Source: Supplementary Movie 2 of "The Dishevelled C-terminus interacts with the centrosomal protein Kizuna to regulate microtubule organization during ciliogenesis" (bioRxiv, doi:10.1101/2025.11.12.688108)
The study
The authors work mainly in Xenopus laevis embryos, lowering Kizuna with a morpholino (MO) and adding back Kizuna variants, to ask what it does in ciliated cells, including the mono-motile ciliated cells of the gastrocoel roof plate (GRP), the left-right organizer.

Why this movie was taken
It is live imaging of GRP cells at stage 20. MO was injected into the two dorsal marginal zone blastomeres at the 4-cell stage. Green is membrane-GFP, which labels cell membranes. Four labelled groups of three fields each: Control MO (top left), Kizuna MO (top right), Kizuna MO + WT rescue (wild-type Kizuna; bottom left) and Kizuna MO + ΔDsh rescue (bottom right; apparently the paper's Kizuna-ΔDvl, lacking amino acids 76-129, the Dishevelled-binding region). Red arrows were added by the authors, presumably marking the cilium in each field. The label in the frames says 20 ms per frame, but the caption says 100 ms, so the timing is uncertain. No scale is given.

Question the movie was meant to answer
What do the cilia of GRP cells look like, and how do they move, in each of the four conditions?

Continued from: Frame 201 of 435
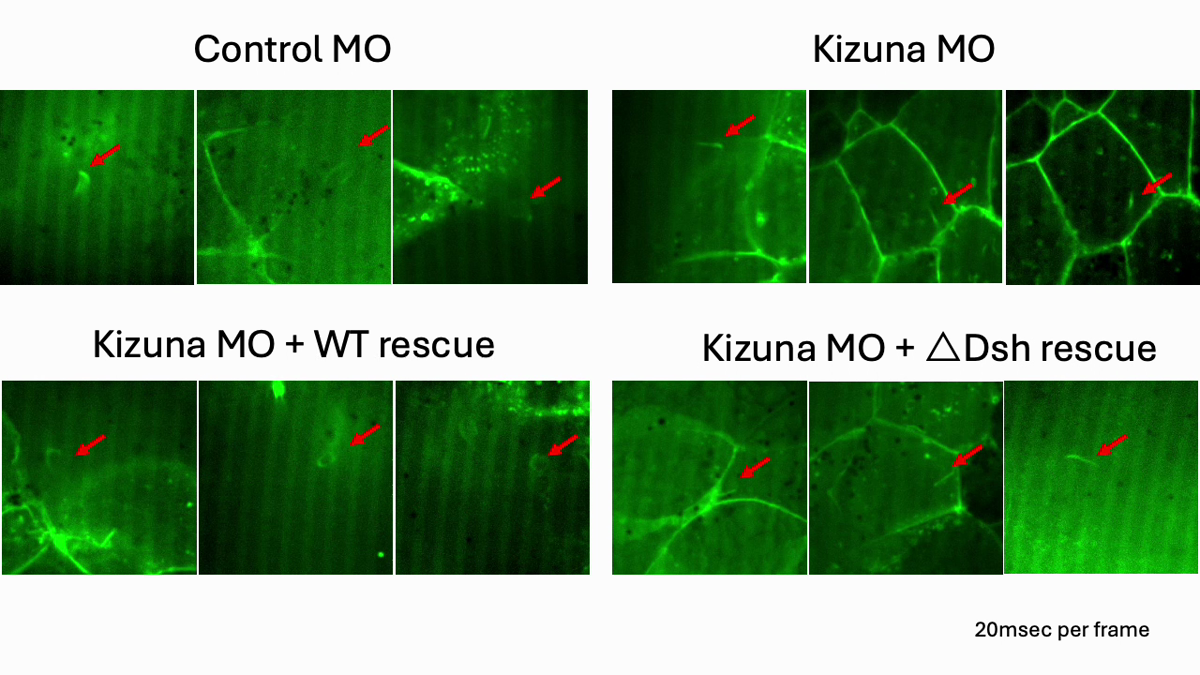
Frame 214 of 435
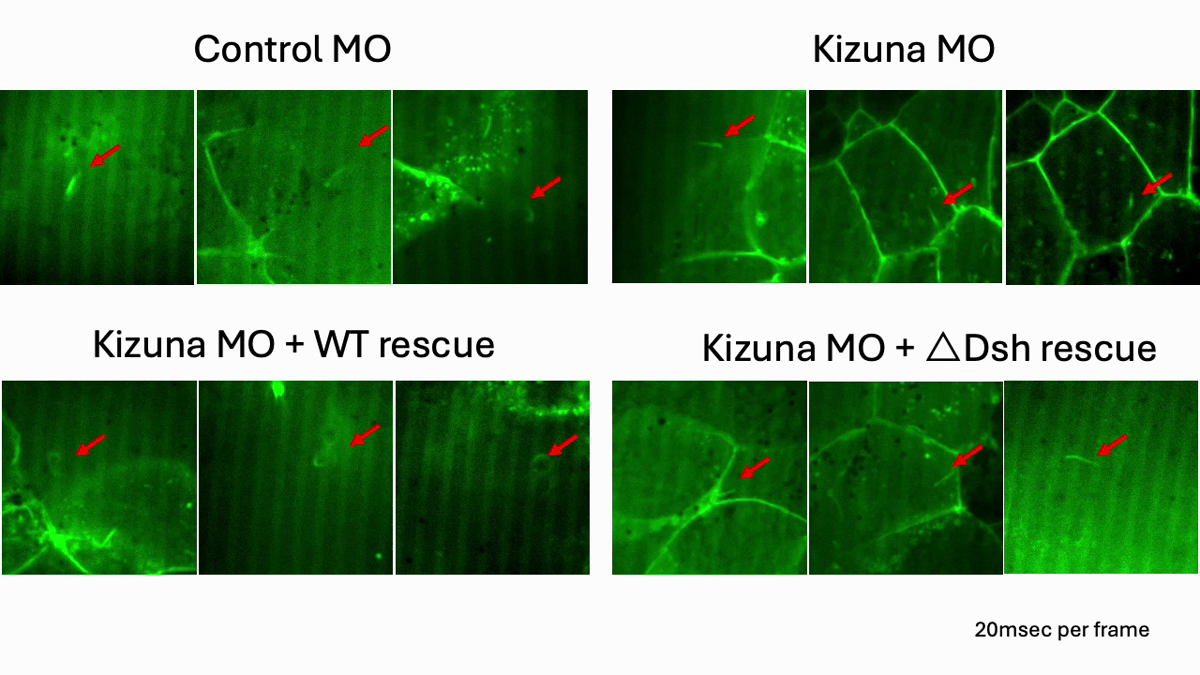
Control and wild-type-rescue cilia keep gyrating, and the first control cilium now supports tilt over shortening: its compact hook lengthens into a broad, tapering fan, then narrows to a bright rod. The axoneme had therefore probably been foreshortened while pointing partly toward or away from the viewer. The third control cilium recovers from a dim spot to a small hook, again consistent with moving through focus.

The second wild-type-rescue cilium opens to a hook, forms two stacked arcs, then becomes a hook again; the arcs probably record opposite sides of one sweep. The third closes from an arc into a ring. Each image is held for about four movie frames, so shapes that persist between nearby frames do not mean a slow beat, and from one new image to the next a fast cilium can have completed more than one cycle.

Kizuna-depleted cilia hold their orientation. The third ΔDsh cilium keeps its bow, so wide sweeping remains absent.

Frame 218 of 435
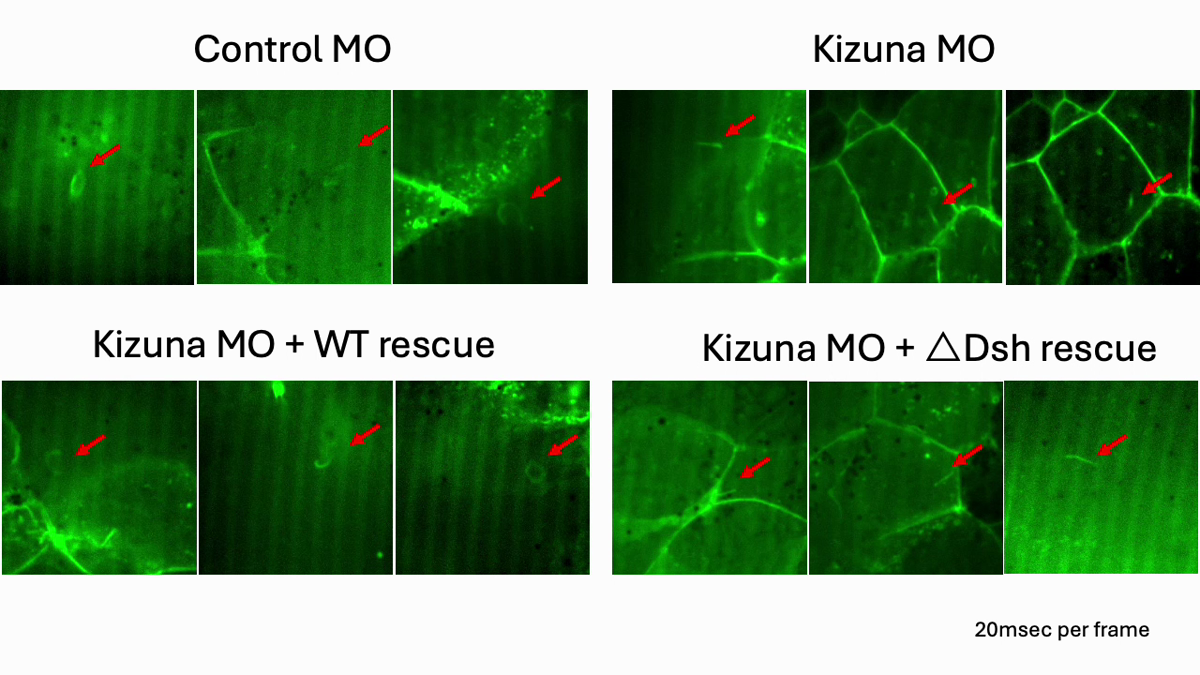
The first two control and first two wild-type-rescue cilia move on to new shapes: the first control rod opens into a narrow loop, the second dims to two faint traces, and the second rescued cilium stays hooked. Their beating therefore continues past the middle of the movie as independent evidence.

The third control and third rescued fields are different. Both return to their opening image in one step. In the control, the cell border and membrane puncta jump back with the cilium, which undoes the slow drift of the tissue so far; no cilium could cause that. These two recordings have simply started again, so later views of them, including any drifting bodies, will not be new observations.

Kizuna-depleted cilia keep their position and orientation, and the third ΔDsh cilium keeps its bow. These fields are not repeated either, so their stillness keeps gaining support.

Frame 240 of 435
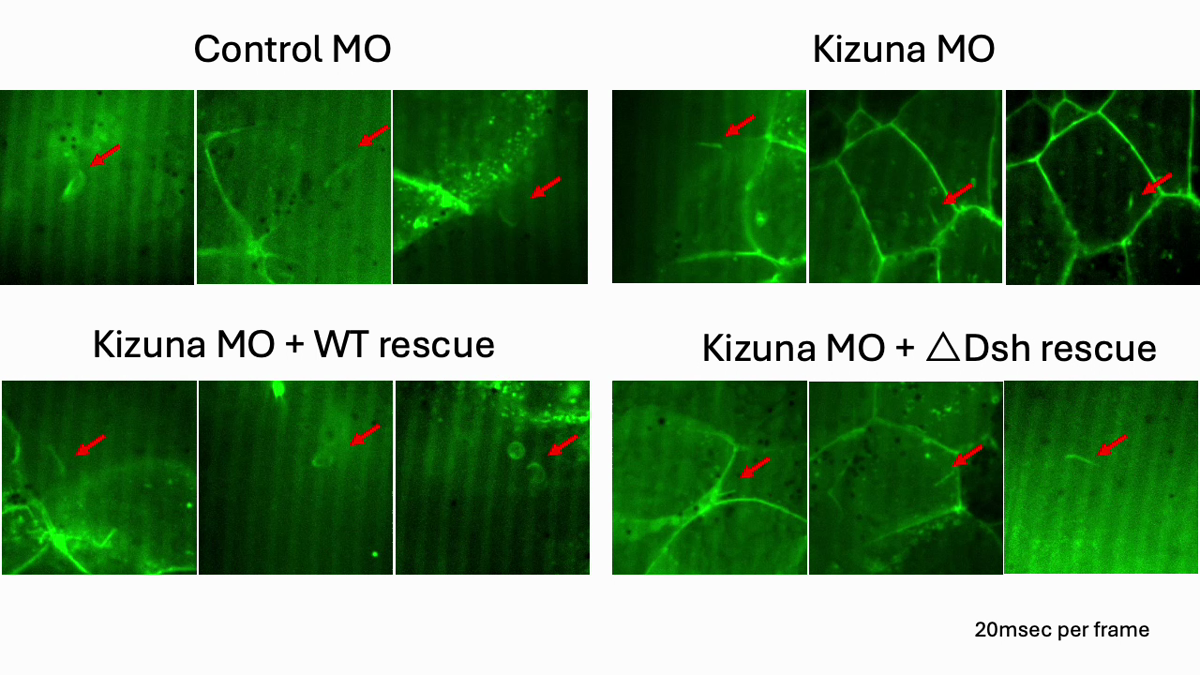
Control and wild-type-rescue cilia again bend widely around anchored bases, and in the first two fields of each group these are new beats. The first control cilium goes from a loop to a bright rod and back to a broad loop, the second sweeps as a faint arc, and the first rescued cilium passes from curl to compact hook to a thin line. The second rescued cilium closes to a ring, flattens, opens to a hook and curls again, which fits restored cyclic gyration.

The third control and third rescued fields are being shown again from their start, so their arcs, cups and the round body beside the rescued cilium are the ones already described.

Kizuna-depleted cilia keep their orientation, and the third ΔDsh cilium keeps its bow. More than half of the images in these fields now agree, so a chance match of beat phase is a poor explanation for their stillness.

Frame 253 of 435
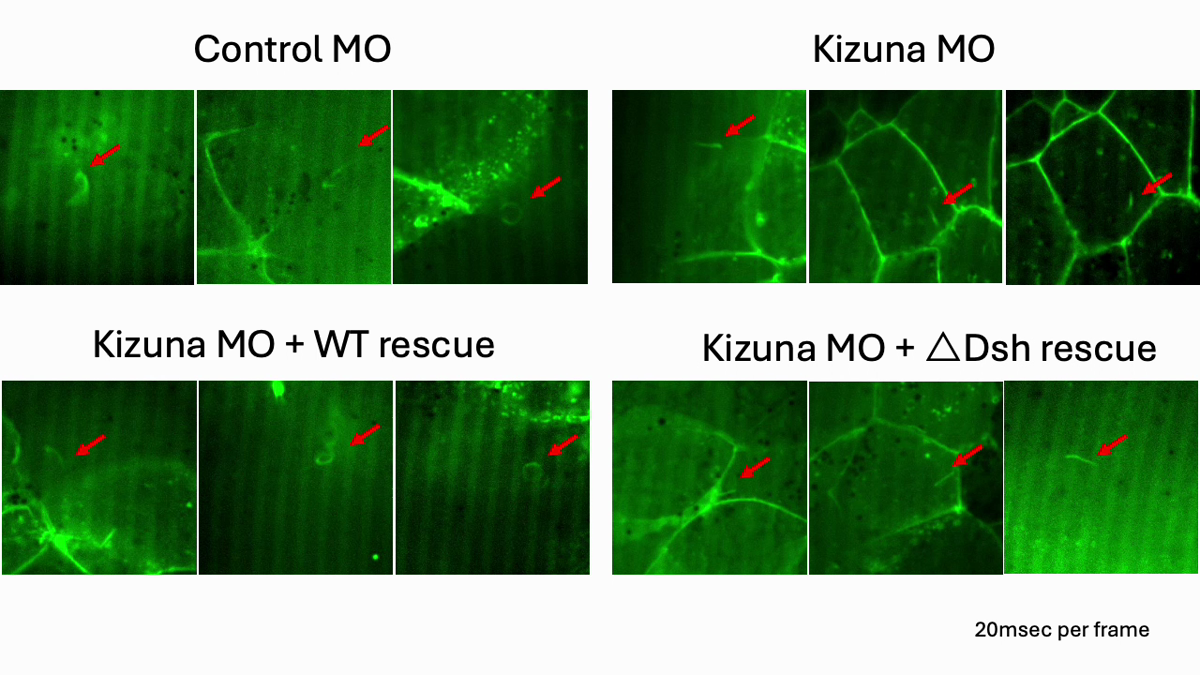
Control and wild-type-rescue cilia still carry their tips around wide paths. The first control cilium turns from a broad loop into a tight hook and then a thick curl, probably because its shaft leans toward the viewer. The second control cilium moves between a clear arc and faint traces as it passes through focus. The second rescued cilium opens, closes into a loop and stays nearly closed, while the first shortens and bends over. The third control and third rescued fields repeat their opening beats, and the bodies beside the rescued cilium there are the ones seen before.

Kizuna-depleted cilia keep their orientation while brightness varies slightly. The third ΔDsh cilium keeps the same bow, with no change that stands out from measurement noise, so neither group shows a beat.

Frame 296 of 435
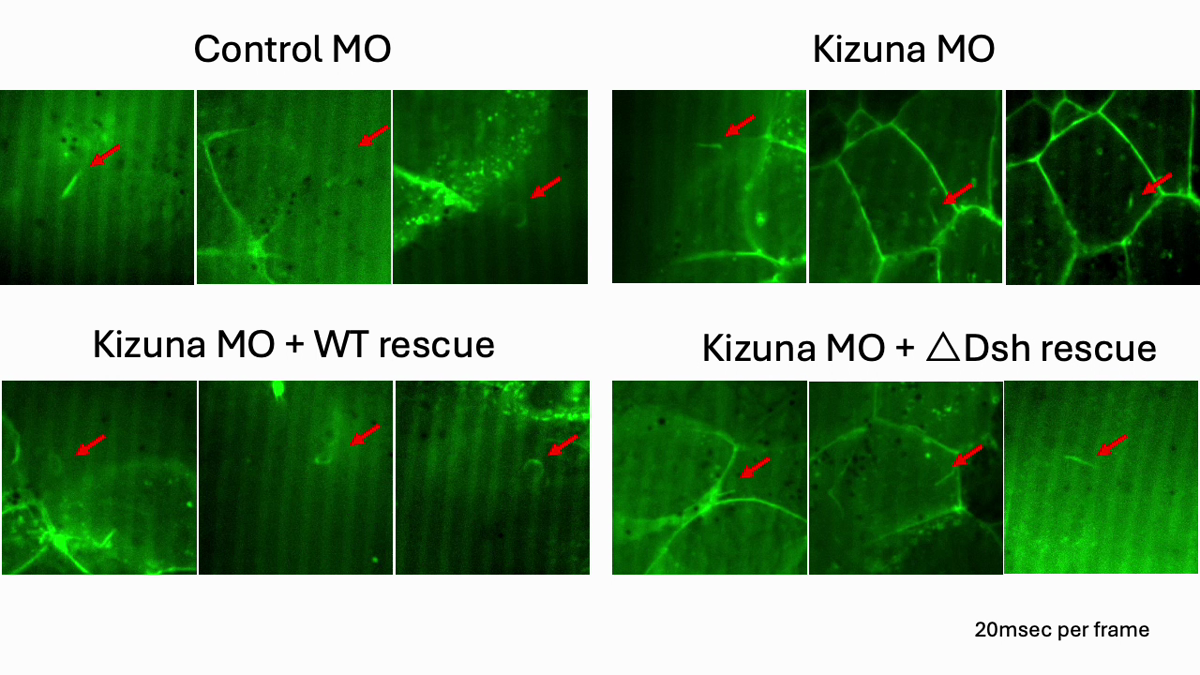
The third ΔDsh cilium loses much of its bow late in this interval: its bend falls by about half within a few images and the shaft becomes nearly straight, without sweeping or returning. This is the first clear shape change in that group, but it is one slow step, not a beat, so it could be slow relaxation, a push from the fluid or a small change of focus as easily as dynein-driven bending.

Control and wild-type-rescue cilia meanwhile go on changing from image to image. The first control cilium forms thick loops for much of the interval and then a slender rod, the second sweeps through arcs and shrinks to a faint trace, and the second rescued cilium alternates between hooks and small loops. The third rescued cilium, shown for the second time, stays a ring or arch at one anchored site while round bodies appear below it and at its side; the ring that stays put is therefore the cilium.

Kizuna-depleted cilia hold their orientation.

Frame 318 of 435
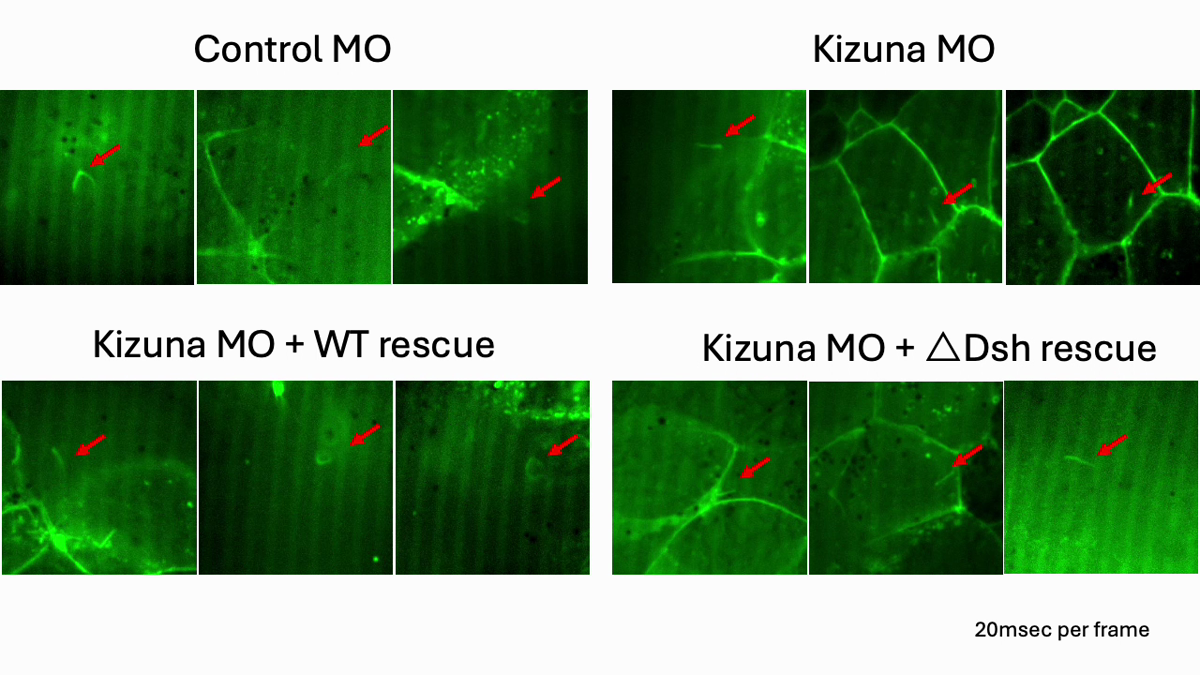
Wild-type Kizuna restores bending in all three rescue fields. The first rescued cilium changes from a faint ring through a slanted rod and an arch to a slender, slightly curved rod, probably as its axoneme tilts in and out of the focal plane. The second alternates between hooks and a small closed loop. The third is a repeat of images seen before.

The first control cilium opens from a rod into an arch, shortens to a compact hook and spreads again into a wide arch. The end beside the bright cell-surface patch stays in place through all of these, as expected for the base. The second control cilium is faint, crossing focus as a thin arc.

Kizuna-depleted cilia hold their orientation, and the third ΔDsh cilium stays straighter than at the start, without sweeping. Because cilia persist in both groups, the deficit shown here is in movement rather than in forming a cilium.

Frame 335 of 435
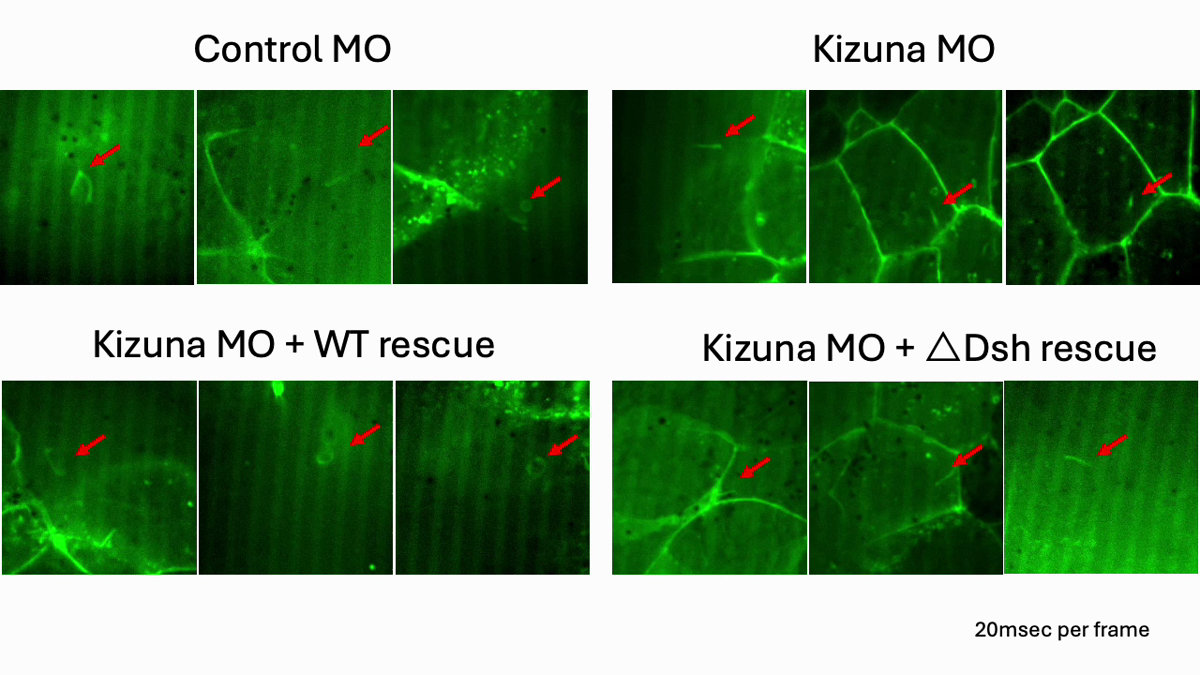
Wild-type Kizuna again supports repeated wide bending. The second rescued cilium widens from a hook, breaks into a spot and a curve, reopens into a broad U and closes again at the same anchored site. A curved axoneme that turns its curve toward and then away from the viewer would look like this, though motion during the exposure could also help close the loop. The first rescued cilium passes from rod to arch and back before bending into a hook.

The first control cilium narrows from arch to rod, then spreads into a broad arch whose two legs meet at the constant end. In a single image this could be a cone swept during the exposure or one sharply bent shaft. These are new beats; only the third control and third rescued fields repeat.

Kizuna-depleted cilia hold their orientation, and the third ΔDsh cilium stays nearly straight and barely moves.

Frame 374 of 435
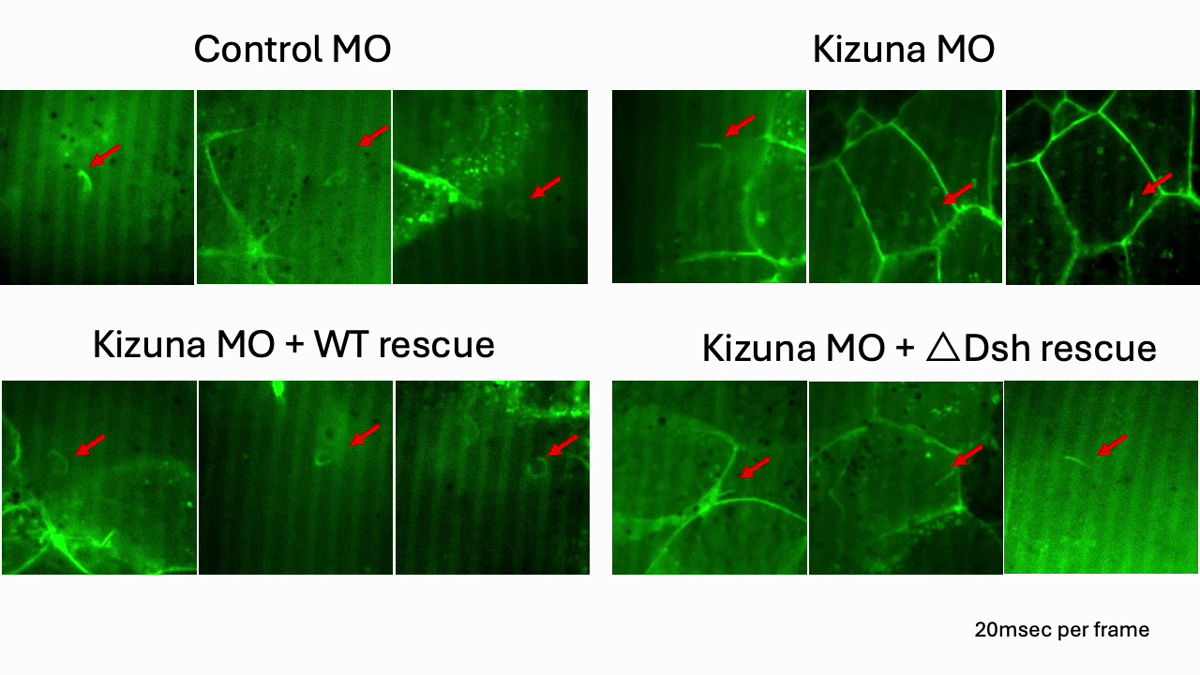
Control and wild-type-rescue cilia go on beating, with the first two fields of each group still giving new images. The first control cilium passes from an arch through loops to a short, bright hook and a thick curved rod before ending as a hook, and the second shifts between narrow loops and small curves, both consistent with tilting through focus. The second rescued cilium opens from a loop through an L shape and keeps alternating between hooks and partial loops.

In the repeated third control field, the round body again leaves the cilium, slows and begins to turn, and in the third rescued field a body is seen on one flank and then on the other. These are the same events as before, so they add no weight to the case for swirling fluid, and leftward flow remains untested.

Kizuna-depleted cilia hold their orientation. The outer part of the third ΔDsh cilium shifts steadily sideways while its near end stays close to its place, a slow pivot of a few degrees rather than a beat.

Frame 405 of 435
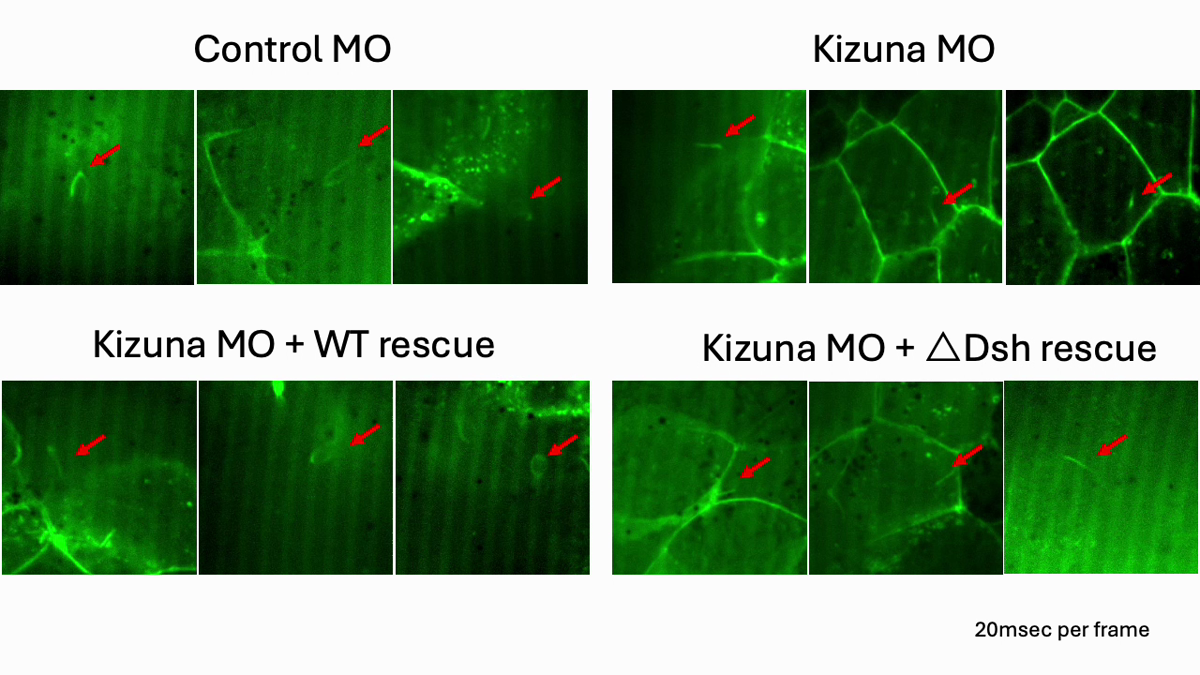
Control and wild-type-rescue axonemes keep carrying their tips around wide paths. The first control cilium lengthens from a short hook into a rod and broad loops, then narrows to an arch. The second comes back from a faint curve to a slender, elongated loop, so its earlier shortening was probably tilt or defocus. The first rescued cilium uncurls from an open arc to a nearly straight line, and the second goes from partial loop to hook and back. The third field in each group repeats earlier images.

The third ΔDsh cilium goes on pivoting: its outer part has swung further in the same direction, without reversing. A beat would return within a fraction of a second in the normal GRP, so this is probably passive, for instance slow turning of the cell surface or a push from the fluid, although weak dynein activity cannot be excluded. Kizuna-depleted cilia vary slightly in brightness but hold their orientation. Kizuna lacking the Dishevelled-binding region still shows no restored sweep.

